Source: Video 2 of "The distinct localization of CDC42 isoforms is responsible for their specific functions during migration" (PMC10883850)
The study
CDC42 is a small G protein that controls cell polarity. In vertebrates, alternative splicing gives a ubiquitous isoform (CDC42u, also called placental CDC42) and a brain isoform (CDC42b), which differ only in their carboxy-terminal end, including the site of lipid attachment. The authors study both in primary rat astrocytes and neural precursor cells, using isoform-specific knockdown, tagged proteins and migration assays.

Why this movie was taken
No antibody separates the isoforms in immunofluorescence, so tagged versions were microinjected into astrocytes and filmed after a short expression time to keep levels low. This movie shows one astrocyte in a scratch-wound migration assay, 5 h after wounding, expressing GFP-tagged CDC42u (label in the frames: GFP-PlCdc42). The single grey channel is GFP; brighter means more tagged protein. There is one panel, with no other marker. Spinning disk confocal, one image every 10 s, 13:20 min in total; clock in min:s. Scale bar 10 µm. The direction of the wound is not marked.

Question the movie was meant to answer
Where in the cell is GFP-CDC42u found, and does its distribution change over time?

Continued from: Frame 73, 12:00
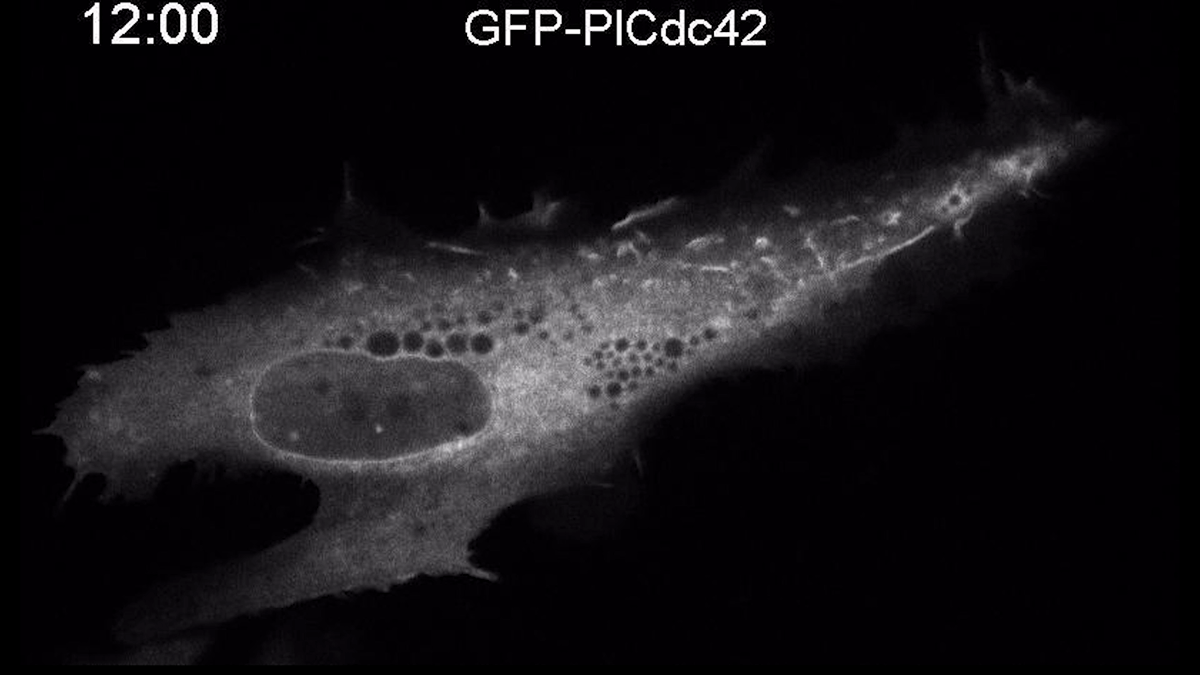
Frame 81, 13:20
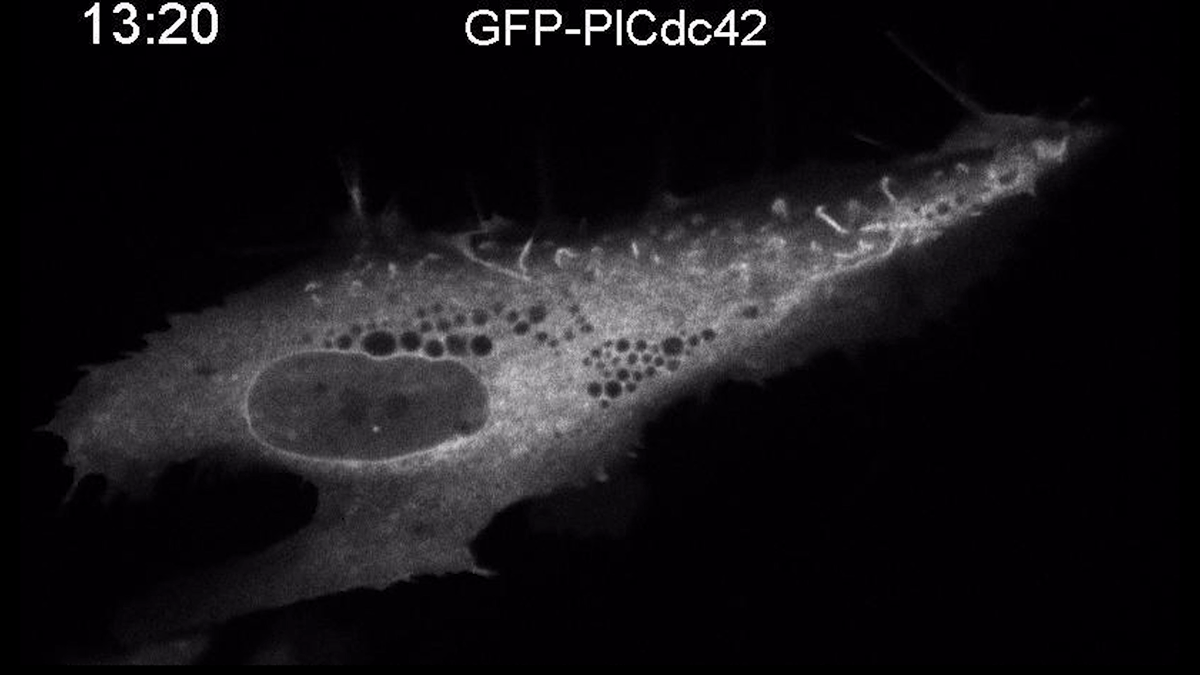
The astrocyte ends the movie still reshaping its surface while its process shortens slightly. The veil beside the tip ruffles up by 12:30, respreads with a serrated edge, then draws into a triangle trailing a long, thin fibre by 13:10, probably a filopodium or retraction fibre. Above the nucleus, the fan becomes a sloping, CDC42u-lined sail by 12:30, then collapses to a few spikes, and dorsal fingers on the process lengthen and hook.

The collared lumen probably persists: it shifts about another micrometre toward the cell body, gains small neighbours from 12:10, dims when the plane is highest at 13:00 and shows again among branching folds by 13:20. A lifetime of some 3 min fits a vesicle better than a passing gap between folds. Squeezed cytoplasm could still form its collar, so a CDC42u coat remains unproven.

Over 13 min, then, CDC42u occupies the cytoplasm, nuclear rim and dynamic plasma membrane, with vesicle association unproven. The tip ends about 2 to 2.5 µm behind its starting position. The steady cytoplasmic pool fits RhoGDI-bound protein known from other work. CDC42u's visible changes mainly follow membrane folding and optical height, with no lasting shift between compartments, though rapid exchange would be invisible here.

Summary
CDC42u shuttles between a RhoGDI-bound cytosolic pool and membranes reached through its geranylgeranyl tail, where, as known from other work, its active form promotes polarity and actin-driven protrusion. In this astrocyte it fills the cytoplasm, is lower in the nucleus, and marks the nuclear rim and the plasma membrane. Over 13:20 the cell keeps reworking its surface: a flank lamella folds back by 01:10 and respreads from 02:30, and marginal lines give way to veils at two sites by 05:40. A hairpin fold lines the process end from 07:30 to 08:50, then gives way to a row of lumens by 10:00, one of which probably persists to the end. No cup is seen sealing. CDC42u's brightest lines follow these folds, several fading as the membrane flattens. Despite this activity the process does not advance: its tip gains about 1 µm by 03:00, then ends 2 to 2.5 µm behind its start. The optical plane jumps several times and drifts upward overall, and the nuclear rim's brightness follows it closely, with no further trend over time.

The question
Partly answered. GFP-CDC42u is in the cytoplasm, at the nuclear rim and on the plasma membrane, including folds and filopodia, throughout the movie (00:00, 03:30, 13:20). It is brightest on the folds at the process end, clearest at 04:40 and 08:30. Its membrane pattern changes within 10 to 30 s, mainly with membrane folding and optical height (03:40 to 04:10), and no lasting shift between compartments is seen. Enrichment at the process end is unproven, because thickness and doubled membrane also brighten it, and by 12:00 the process is no brighter than the cytoplasm beside the nucleus. Vesicle association is uncertain: one collared lumen lasts about 3 min, but nothing here resembles the many bright rings and dots that GFP-CDC42b marks in the report's companion astrocyte movie. No Golgi ribbon stands out, although CDC42 is known at the Golgi in other cells (PMC5575334). Without a wound direction, membrane marker or activity reporter, the movie cannot establish leading-edge recruitment or where CDC42u is active.

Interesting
First, dorsal fingers concentrate along one flank of the process, while the opposite lamella's edge moves little (03:30, 08:30, 13:20). Ruffling may be polarised across the cell, perhaps toward the wound. I am fairly sure of the asymmetry, not its cause. Marking the wound, imaging volumes with a membrane dye, and adding a CDC42 activity sensor would test it.

Second, a bright speck inside the nucleus is visible from 00:30 and recurs in one place to 13:20, brightening whenever the plane rises; a second joins it in higher planes from 03:50. Both are probably structures above the first focal level, such as envelope infoldings carrying CDC42u, or nuclear aggregates. The prenylated isoform also carries a nuclear localization sequence (PMC9868626), which could explain the weak nuclear pool. Lamin and ER markers, plus a CDC42u mutant that cannot be prenylated, would separate these.

Third, the round perinuclear compartments exclude CDC42u, lack clear rims and barely rearrange, unlike the changing lumens in the process. They are probably lipid droplets, with moderate confidence, and the process lumens may be endocytic. A neutral-lipid dye, LAMP1 labelling and fluorescent dextran uptake would test both.

